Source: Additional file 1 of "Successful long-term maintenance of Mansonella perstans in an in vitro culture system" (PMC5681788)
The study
The authors collect infective third-stage larvae (L3) of the human filarial nematode M. perstans from Culicoides midges fed on an infected donor. They place the larvae in 48-well plates on a layer of monkey kidney epithelial cells (LLC-MK2), in DMEM with 10% foetal bovine serum, at 37 °C and 5% CO2, and check them daily under an inverted microscope.

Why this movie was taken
It is the earliest of four recordings of the cultures (days 20, 30, 40 and 50). It was recorded on day 20 at 10× magnification, as a single view with a digital camera. No fluorescent marker is described; the worm is seen as a darker outline on a brownish background. Other dark clumps in the field are not labelled. No drug treatment is being tested. The frames have no scale bar or clock, and the real time between frames is not stated. In the study, motility was graded by eye from 0 (no movement) to 3 (vigorous movement of the worm).

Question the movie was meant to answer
What do the worms look like on day 20 of culture, and do they move, and if so how?

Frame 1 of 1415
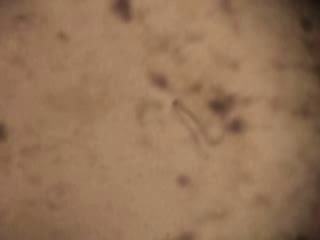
The system is a parasitic larva kept alive outside its host. *Mansonella perstans* enters humans as an infective L3 when a midge bites; here, LLC-MK2 kidney cells, serum and 37 °C stand in for human tissue. In filarial cultures generally, warmth and serum help trigger the switch from insect to mammalian life, including the moult to L4, and feeder cells probably supply nutrients and condition the medium.

A nematode has only longitudinal body-wall muscle, working against pressurised body fluid and an elastic cuticle. Motor neurons excite muscle on one side while inhibiting the other, so the body bends rather than shortening much. Repeated bending therefore shows that nerve, muscle and energy supply still work, which is why motility serves as a viability score. The movie asks whether that holds after 20 days.

The larva now lies strongly flexed: its slender body seems to double back at a tight bend, with one limb running out straight and the other sweeping into an open hook. The outline looks continuous, with no obvious break, but its stage, its head end and any shed cuticle cannot be resolved. The dark clumps nearby may be detached feeder cells or debris. A bent posture suits active muscle, but a dead worm can also lie curved, so only change over time will tell.

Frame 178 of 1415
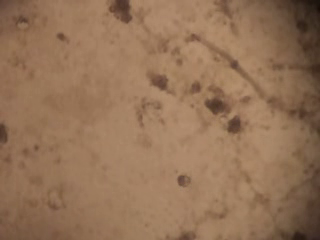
The larva is alive and moving vigorously, so the dead-but-curved alternative raised earlier can be dropped. It leaves its doubled-back posture beside the clumps, throws its body into a wide arch and then a nearly closed loop, bunches into a tighter coil farther along, and finally extends into a long, gently curved line. The clumps hold their positions throughout, so the worm is driving itself rather than being carried by flow.

Closing a loop requires sustained muscle shortening along one side; opening it probably combines relaxation, contraction of the opposite side and recoil of the pressurised, elastic body. Nerve–muscle control and energy supply therefore still work on day 20. The worm often blurs while the clumps stay sharp, suggesting that it lifts out of their plane or moves quickly.

It has shifted position, but these coils look more like thrashing than a regular travelling wave, probably because liquid offers little to push against. Its stage remains unresolved.

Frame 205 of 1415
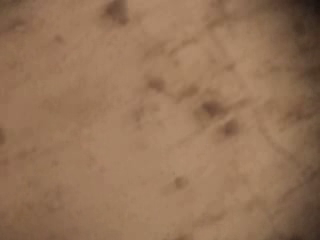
The larva holds its extended posture briefly, then bends again, so its activity includes short pauses between strong flexions. One end curls into a tight hook while the rest of the body blurs, swings round and settles into a steeper, sinuous line past the clumps. The hook and the gentler bends behind it curve in alternating directions, so this is not one uniform C-shaped contraction. Different stretches of the body are probably shortening muscle on opposite sides, as expected if motor neurons control the body regionally, with passive recoil helping to shape the rest.

Such alternating bends could belong to an undulatory wave, which slightly tempers my earlier contrast with thrashing, but no bend can be followed clearly along the body. Whether the hooked end is the head is also unclear.

At the end the clumps blur along with the worm, pointing to a disturbed view or focus, so that final change cannot be scored as motility.

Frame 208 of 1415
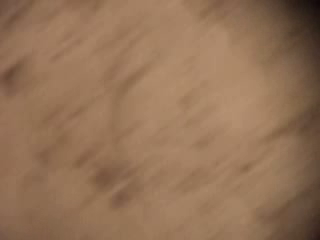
Nothing in this interval can be credited to the larva's muscles. The paired clumps and their neighbours all sweep the same way by a similar amount and smear along that direction, so the whole culture is shifting relative to the camera, probably because the operator is moving the plate to follow the worm or find another. This supports the earlier caution about the final blur and makes a field shift more likely than a focus change alone.

A faint curved outline above the paired clumps could be part of the larva still holding a bend, but it is too smeared to trace end to end or to separate from other strands. Self-driven movement has to be judged by the body changing shape or position relative to the clumps, and that cannot be measured here. The earlier vigorous bending, seen against stationary clumps, still stands as evidence of working nerve and muscle; this brief stretch neither adds to it nor suggests the worm has stopped.

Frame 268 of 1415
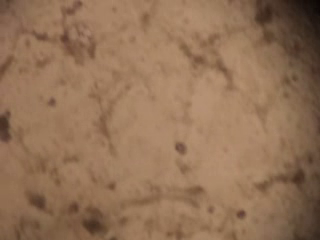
The larva is still alternating between bends and extension, and the culture landmarks let its own movement be separated from the plate's. As the view recovers, it stretches out as a long, faint line, then folds into a sinuous curve and threads past the paired clumps. The landmarks shift together several times, which supports the earlier idea that the operator is moving the plate, probably to follow the worm.

The cleanest evidence comes once the landmarks stop: the larva changes from a blurred, poorly resolved form beside the clumps to a smooth, shallow arch reaching away from them. Its neuromuscular system is therefore still reshaping the body, probably by relaxing the tighter bends while muscle along the inner side of the arch keeps some tension.

When the field shifts again, the arch keeps nearly the same place beneath a neighbouring strand, suggesting a brief hold between flexions rather than exhaustion. Head end and stage remain unresolved.

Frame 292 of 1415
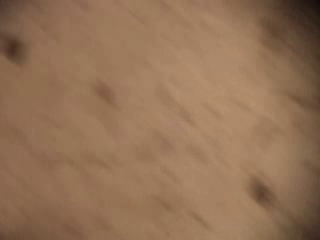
The larva is holding its bend, with no movement of its own to score. The arch keeps the same curve and the same place beneath the neighbouring strand while the culture is nearly still, and then travels with the landmarks as the plate is moved. A fixed strand of the feeder layer is ruled out as the explanation, because that spot was empty a little earlier and the arch formed there while every landmark stood still. The larva is therefore resting between flexions, with muscle along the inner side of the arch probably keeping some tension, or with the elastic body simply lying at ease.

When focus briefly sharpens, the surroundings resolve into branching strands and a cluster of rounded, pale-centred compartments. These are probably LLC-MK2 cells that have rounded up, become vacuolated or pulled together, as ageing monolayers can, though debris is possible.

The operator then sweeps on to a neighbouring area, leaving the resting larva behind. A long, faint, gently curved line appears there; it could be a worm or another strand, and smearing hides it before any bending can be tested.

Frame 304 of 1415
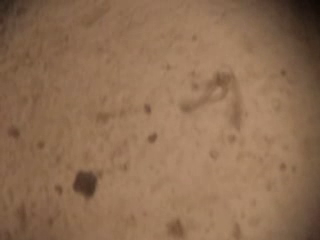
A larva in this newly reached area is flexing vigorously, giving fresh direct evidence of working nerve and muscle. As the plate settles, it lies with a sharp elbow between two limbs. It then folds into a hairpin with a long, straight limb, and soon after into a tight fold around a small opening, with another limb trailing away at a steep angle. The dark clumps keep their arrangement while the worm changes shape among them, so plate movement cannot explain it.

Bends this sharp within a few frames probably need strong muscle shortening along one side of a short stretch, while neighbouring stretches stay nearly straight. That fits the regional control suggested earlier.

A small knot beside the worm stays fixed relative to the clumps while the limbs swing around it. The larva may be snagged on feeder-cell debris or simply lying across it; a shed cuticle cannot be identified.

This is more likely a second larva than the first one. The resting worm was left roughly two body lengths away, measured through the clumps the two views share, and it would have had to cover that distance within about 18 frames, far more than the earlier worm's thrashing achieved in as many. At least two larvae are then probably active in this culture.

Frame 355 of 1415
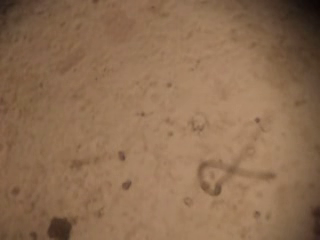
The larva runs through a full cycle of coiling, extension and recoiling, so its neuromuscular system can drive large bends, release them and soon bend again. From its folds beside the knot it gathers into a tight ring, opens into a long curve while the plate is being moved, then stretches into a sinuous line.

The landmarks then hold still, giving the cleanest test. One stretch of the body straightens while a bend farther along persists, supporting regional control of the muscle. Within a few more frames, the worm folds into a hooked loop with its limbs crossing. The fainter limb probably lies out of focus, so the bending is likely three-dimensional.

The knot stays with the substrate as the worm moves clear, so my earlier suggestion of snagging is now unlikely; it looks like a granular rounded cell or debris. Such repeated whole-body flexion fits the vigorous end of the motility scale, although the coiling brings little clear directed travel.

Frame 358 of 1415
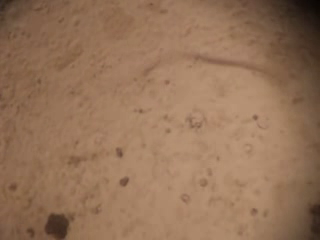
The larva now lies as a long, shallow arch on the far side of the rounded, granular cell, with its hooked loop undone, but how it got there was probably not recorded. Overall light level, colour balance and framing all step at the same instant, while the worm jumps by about half its body length without any intermediate posture. A break in the recording explains all of these together better than one very fast uncoiling.

The same rounded cells keep their arrangement, so this is the same spot, and probably the same worm. At some point the muscle holding the tight bends must have relaxed, with elastic recoil and contraction on the opposite side probably helping to straighten the body. The undisturbed cells suggest that it moved above the layer without dragging it. Parts of the arch fade while one stretch stays distinct, consistent with a body tilted through the depth of the medium.

This jump therefore cannot be used to judge speed, or to show that coiling carries the worm along; a second larva entering during the gap also remains possible.

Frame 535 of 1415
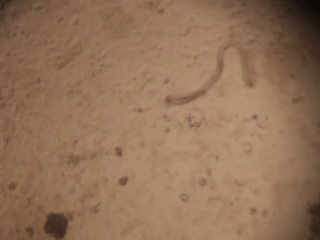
The larva keeps cycling between tight coiling and extension, now against a culture that stays almost still, so nearly all the movement is its own. From the shallow arch it bends into a U at one end with a straight limb, gathers into blurred loops, opens into an S with one end hooked, and stretches out with a hairpin at one end. It then knots into two crossing loops before releasing into the present open, sinuous posture. Local bends beside straighter stretches again fit regional muscle control, and repeated release shows that the muscle relaxes as well as contracts.

The body crosses itself, and its turns and tips darken where it probably points along the light path, which supports three-dimensional bending. Despite this effort it stays near the same granular cell, so coiling here gives little net travel, probably because liquid offers poor purchase. Only one worm is evident, making a second larva less likely for the earlier jump. No fatigue is apparent; stage and head end remain unresolved.

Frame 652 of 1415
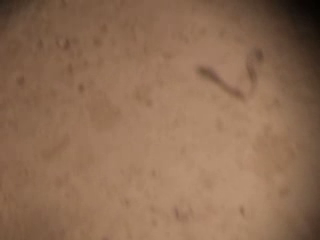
The larva is now moving away from the granular cell it had stayed beside, so its thrashing does produce net travel, and my earlier remark about little displacement holds only for that stretch. While the culture stays still, it closes into a large loop with a smaller one, opens into a U with folded ends, stretches into a long, straight limb with small hooks, then bunches into a compact coil farther off. Bunching after extension probably draws the trailing body toward the leading part, though drift in the medium could add to the shift.

The tight end hooks beside a straight stretch again fit locally controlled muscle, and the overlapping, darkened folds suggest bending in depth.

The operator then moves the plate, probably to keep the worm in view. The larva extends again and refolds into a V with one end hooked, still farther from the cell. The final blur affects the whole culture, so it says nothing about the worm's speed. The sustained large flexions still fit vigorous motility, with no sign of fatigue.

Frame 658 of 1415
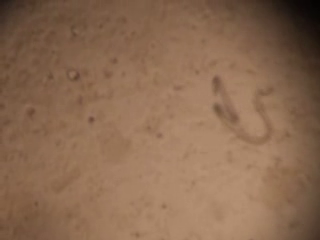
The larva is refolding at both ends while its middle keeps one broad bend, again showing that separate body stretches are controlled locally. The culture landmarks all shift together as the plate is moved, which accounts for most of the worm's displacement but not for its change of shape. The sharp V rounds into a U. At one end a hairpin opens into a small crook, probably as muscle on its inner side relaxes and the elastic body recoils. At the other, the thick straight limb resolves into two strands lying side by side, with dark, blunt turns or tips.

The limb I described as straight last time was therefore probably a doubled-back stretch seen overlapping. The dark spots fit a body turning steeply through the medium, so the fold is likely three-dimensional. The join between strands is not clear, so a second larva crossing the first cannot be excluded, though one continuous body seems simpler. Net travel is not evident in this brief stretch.

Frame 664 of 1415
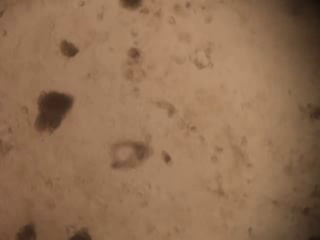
The larva is still refolding its body, but it can be followed for only part of this stretch. The broad U collapses into a compact shape, with a short, dark S-shaped stretch at one end and the rest reduced to a faint smear. The plate is moving then, but a shift alone cannot turn a U into an S. Neighbouring stretches are therefore probably bending in opposite directions, with the dark part turned steeply through the medium and the faint part out of focus or swinging fast.

The culture around it then changes abruptly to an area with large, dark clumps and no recognisable landmarks. This is most likely a cut in the recording: the light level steps at the same instant, and the new area is sharp at once, whereas the earlier fast plate moves smeared the whole field. A worm-like body lies there, tightly coiled around a small opening with a dark, thickened overlap. It may be the same larva or another, and the time between is unknown. The coil is seen too briefly to tell a sustained contraction from inactivity, so its viability is still open.

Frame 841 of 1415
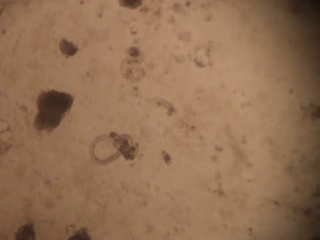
The coiled larva in this new area is alive, settling the viability question left open last time: it uncoils and recoils while the clumps around it hold their places. The ring opens into three limbs spreading from a dark crossing. One limb resolves into two strands meeting at a dark turn, so it is probably a hairpin, while another fades as it leaves the focal plane. The body then gathers into two loops beside a tight knot, and finally into one wide, open loop.

Its tempo is clearly slower than that of the larva before the cut. The three-limbed shape persists with small adjustments for about fifty frames, and the final loop for about as long, whereas the earlier worm replaced its whole posture within a few frames. One stretch is probably holding steady tension while its neighbour bends, again fitting regional muscle control. The slower pace could reflect another larva, a quieter spell, cooling on the microscope stage or a different recording speed; the movie does not say which.

The knot drifts slightly with the worm, so it is probably mostly the body's own overlapping folds, though adhering debris, shed cuticle or a second worm cannot be excluded. Recoiling in place brings little net travel here.

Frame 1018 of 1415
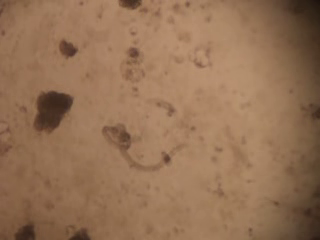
The larva unwinds one part of its body while keeping the rest coiled. The wide loop tightens, reopens as two hooks on opposite sides of the knot, then gives way to a single limb. The limb extends from the knot, lengthens and bends progressively into a broad arc, probably through shortening along its concave side as the fold that stored it relaxes. The culture stays still, so this is the worm's own work.

The knot keeps rearranging, from an elongated bundle to a compact coil to a small open ring with a dark overlap. This strengthens the view that it is mostly folded body, although a second worm or adhering cuticle still cannot be excluded. The limb crosses the small dark particle without displacing it, so they probably lie at different depths. The last posture change is smaller than the earlier ones, suggesting a partial hold rather than fatigue; the coiled part has moved only a little.

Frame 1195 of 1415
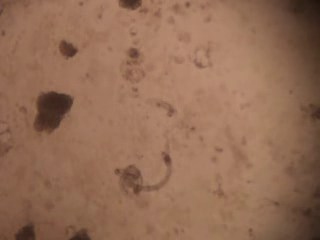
The larva swings its coiled part around a limb that stays extended, and alternates long holds with sudden refolding. A fold opens into a round ring beside the dense knot and changes little for a long stretch; the whole coil then swings down toward the arc within a few frames. There it holds again for about sixty frames, before the ring narrows, sweeps about as a bent limb and collapses into a compact, multi-turn coil. The surrounding clumps stay still, so the worm does this itself, probably by shifting which side of each stretch shortens, with sustained muscle tension keeping the posture between changes.

The outer limb repeatedly crosses the small dark particle, but it is not attached there. It lifts clear of the particle as the coil swings down, settles across it again, and later bows out past it on the far side, while the particle never moves. This fits the earlier view that limb and particle lie at different depths. The free end meanwhile swings from pointing sideways to pointing along the coil-to-clump direction and then fades.

A second strand runs from the knot toward the particle during the long hold, so a folded-back limb is likely, though another worm remains possible. The blunt dark projection from the final coil could be a body end or a steep turn.

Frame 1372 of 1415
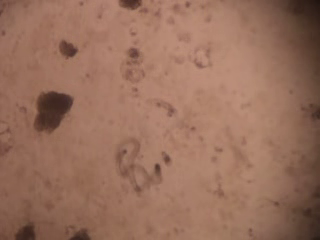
The larva draws in the limb that lay across the small dark particle and unfolds another stretch of its body on the opposite side. The crossing limb shortens beside the particle as the whole body gathers into a round, multi-turn coil, leaving only a short projection on that side. A hairpin then pushes out of the far side and opens within a few frames into a long arch, which later straightens with a bend near the knot. The particle and surrounding clumps stay put. Because a stub still shows on the old side as the arch appears, this is more likely a different part of the body, perhaps the other end, than the same limb swung across.

The knot stretches into a hairpin, splits into loops, bunches again beneath a broad arc, then opens into a ring beside a crooked limb and finally into loose, crossing loops. Its changes are now more nearly continuous, with shorter holds. Because it repeatedly unravels, it is mostly folded body, and a lasting clump of adhering cuticle is now unlikely. Contraction probably alternates between sides in different stretches, with elastic recoil helping each fold open.

Several dark, blunt points remain; some are probably steep turns rather than ends, and the crossings still leave a second worm possible. Net travel is small, and no fatigue is evident.

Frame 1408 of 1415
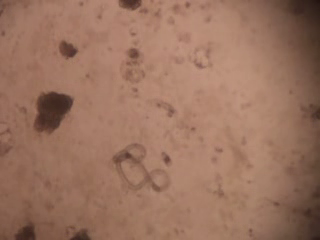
The larva is still coiling strongly as the recording nears its end, first slowly and then in faster changes. Its kidney-shaped loop and angled, dark-tipped limb at first only adjust, as if muscle tension is partly held. The body then swings abruptly into a straight limb above a blurred loop, opens a wide arc beside a ring, closes one larger ring with a free limb projecting, and finally draws into a chain of three loops. The culture stays still, so muscle must be driving this, probably by shifting contraction between sides and stretches while elastic recoil reopens the folds.

The arc crosses the small dark particle and leaves it unmoved. The ring with its free limb and the final loops can each be traced as one self-crossing body, and the traced length matches that of the extended worms seen before the cut. One worm is therefore enough to account for the whole figure, including what had been the knot.

Nerve, muscle and energy supply therefore still support large, mostly in-place flexions on day 20, here at a quicker pace than during the long holds earlier in this area. Without a clock, the rate cannot be measured in real time, and larval stage and head end remain unresolved.

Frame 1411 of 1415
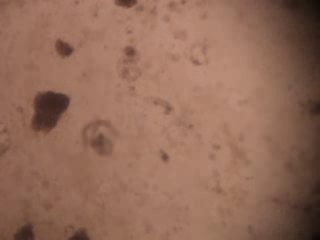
The larva is now a compact coil, a broad ring around a smaller, dark-centred fold, lying clearly closer to the large dark clump and farther from the small particle. The three-loop chain has gone, but how it closed was probably not recorded. Light level, focus and framing all step at the same moment, and the worm moves by about a quarter of its body length in one step, far more than in its usual steps in this area. A break in the recording is the likeliest reason, although a jolt to the plate that also carried the worm is possible. The culture landmarks shift only slightly and together, so that small shift cannot itself account for the new place or shape.

Muscle along the inner side of the ring is probably shortening, while overlapping or steeply turned body makes the dark centre. The softness of the coil says little about its speed or depth, because the clumps have softened too.

The displacement therefore does not show that one flexion can throw the body sideways, and it leaves the description of mostly in-place flexion standing. The larva is still holding a tight, active-looking bend just before the recording ends.

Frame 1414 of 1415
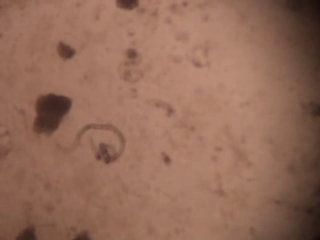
The larva is releasing one part of its coil while keeping the other tightly folded. The broad ring opens into a smooth arch, and the limb beyond it curves the opposite way toward the large clump and fades, probably as it leaves the focal plane. The landmarks shift only slightly and together, so the worm does this itself. Muscle is probably relaxing along the inside of the old ring, aided by elastic recoil, while the S-shape suggests that neighbouring stretches are shortening on opposite sides.

The dark centre of the coil resolves into a small fold with several blunt dark points and a thin strand rising from it. If the faint limb is one end of a single worm, at most one of these points can be the other end, so most are probably steep turns. The fold cannot be traced end to end here, but nothing in it requires a second worm.

The recording thus closes with nerve and muscle still working on day 20, and with an evenly slender, apparently unbroken arch. Stage and head end remain unresolved.

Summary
A nematode larva bends by shortening longitudinal muscle on one side against pressurised body fluid and an elastic cuticle, so repeated bending shows that nerve, muscle and energy supply work. On day 20 of culture, a larva starts doubled back (frame 1), then arches, coils and extends among stationary clumps, with a short still hold at about frames 166–184. Plate movement interrupts the view from frame 205, but when the culture is still (frames 241–262) the worm can be seen forming a shallow arch, which it then holds as the operator moves away. By frame 298–304 a larva about two body lengths from it, probably a second one, is folding vigorously. That larva coils and uncoils through frame 535 and moves away from a granular cell by frame 652; a step in the recording at frame 358 hides one of its changes. At frame 664 the recording most likely cuts to another area. The larva there, possibly one of the earlier ones, moves more slowly at first, with holds of about 50–60 frames, then more continuously after about frame 1165. Another step in the recording precedes its displaced coil at frame 1411, and it is still unfolding at frame 1414. These are frame numbers; real time is unknown.

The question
The movie clearly shows that larvae move on day 20, but only partly shows what they look like. A slender worm, apparently unbroken where it can be traced, moves by coiling, hooking and extending its whole body, with holds and only occasional net travel. The best evidence comes when the culture is still: frames 1–199, 241–262, 358–622 and 664–1408. Vigour is not uniform. Between successive sampled frames (three apart), the worm's outline overlaps itself by only about 40% at frames 358–622, but by about 72% at frames 664–1390. By eye the first areas fit the vigorous end of the 0–3 scale, while the last alternates long holds with strong flexions. Frames 205–214 and 265–295 add little because the plate moves, and the jumps at 358 and 1411 should not be read as speed. Stage, moulting, head end and absolute length cannot be determined. Probably two or three larvae at most are shown, which cannot give the proportion surviving, and without a clock the bending rate cannot be measured.

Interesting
1. In the last area, one part of the worm often stays tightly folded while another extends or swings (frames 841–1414). Because the figure can be traced as a single body of ordinary length at frames 1402–1408, a second worm is not needed to explain it. It could reflect regional motor control or a head–tail difference. I am fairly sure of the pattern, unsure of the cause. Sharper, timed imaging at several focal depths, with both ends identified, would test it.

2. Vigorous coiling usually yields little travel. Liquid alone need not prevent progress: *C. elegans* swims in thin fluid with bends that pass from head to tail [PMC4277086]. These larvae show coiling without a clear travelling bend. Coiling may suit an animal that must pass through skin and tissue before settling, as *M. perstans* does, in the serous cavities [PMC5438187]; this is a guess. Tracking worms in liquid, methylcellulose and collagen gel would test whether resistance turns thrashing into crawling.

3. The pace differs between areas, and rounded, vacuolated-looking bodies and dark clumps surround even active worms. The difference could lie between larvae, in cooling on the stage, or in recording speed. If the bodies are deteriorating LLC-MK2 cells, larval vigour may not require an intact layer. My confidence is low, because the objects are unlabelled. Timed recordings of individually followed larvae at 37 °C, with live/dead staining and feeder-free, conditioned-medium and renewed-feeder cultures, would test this.

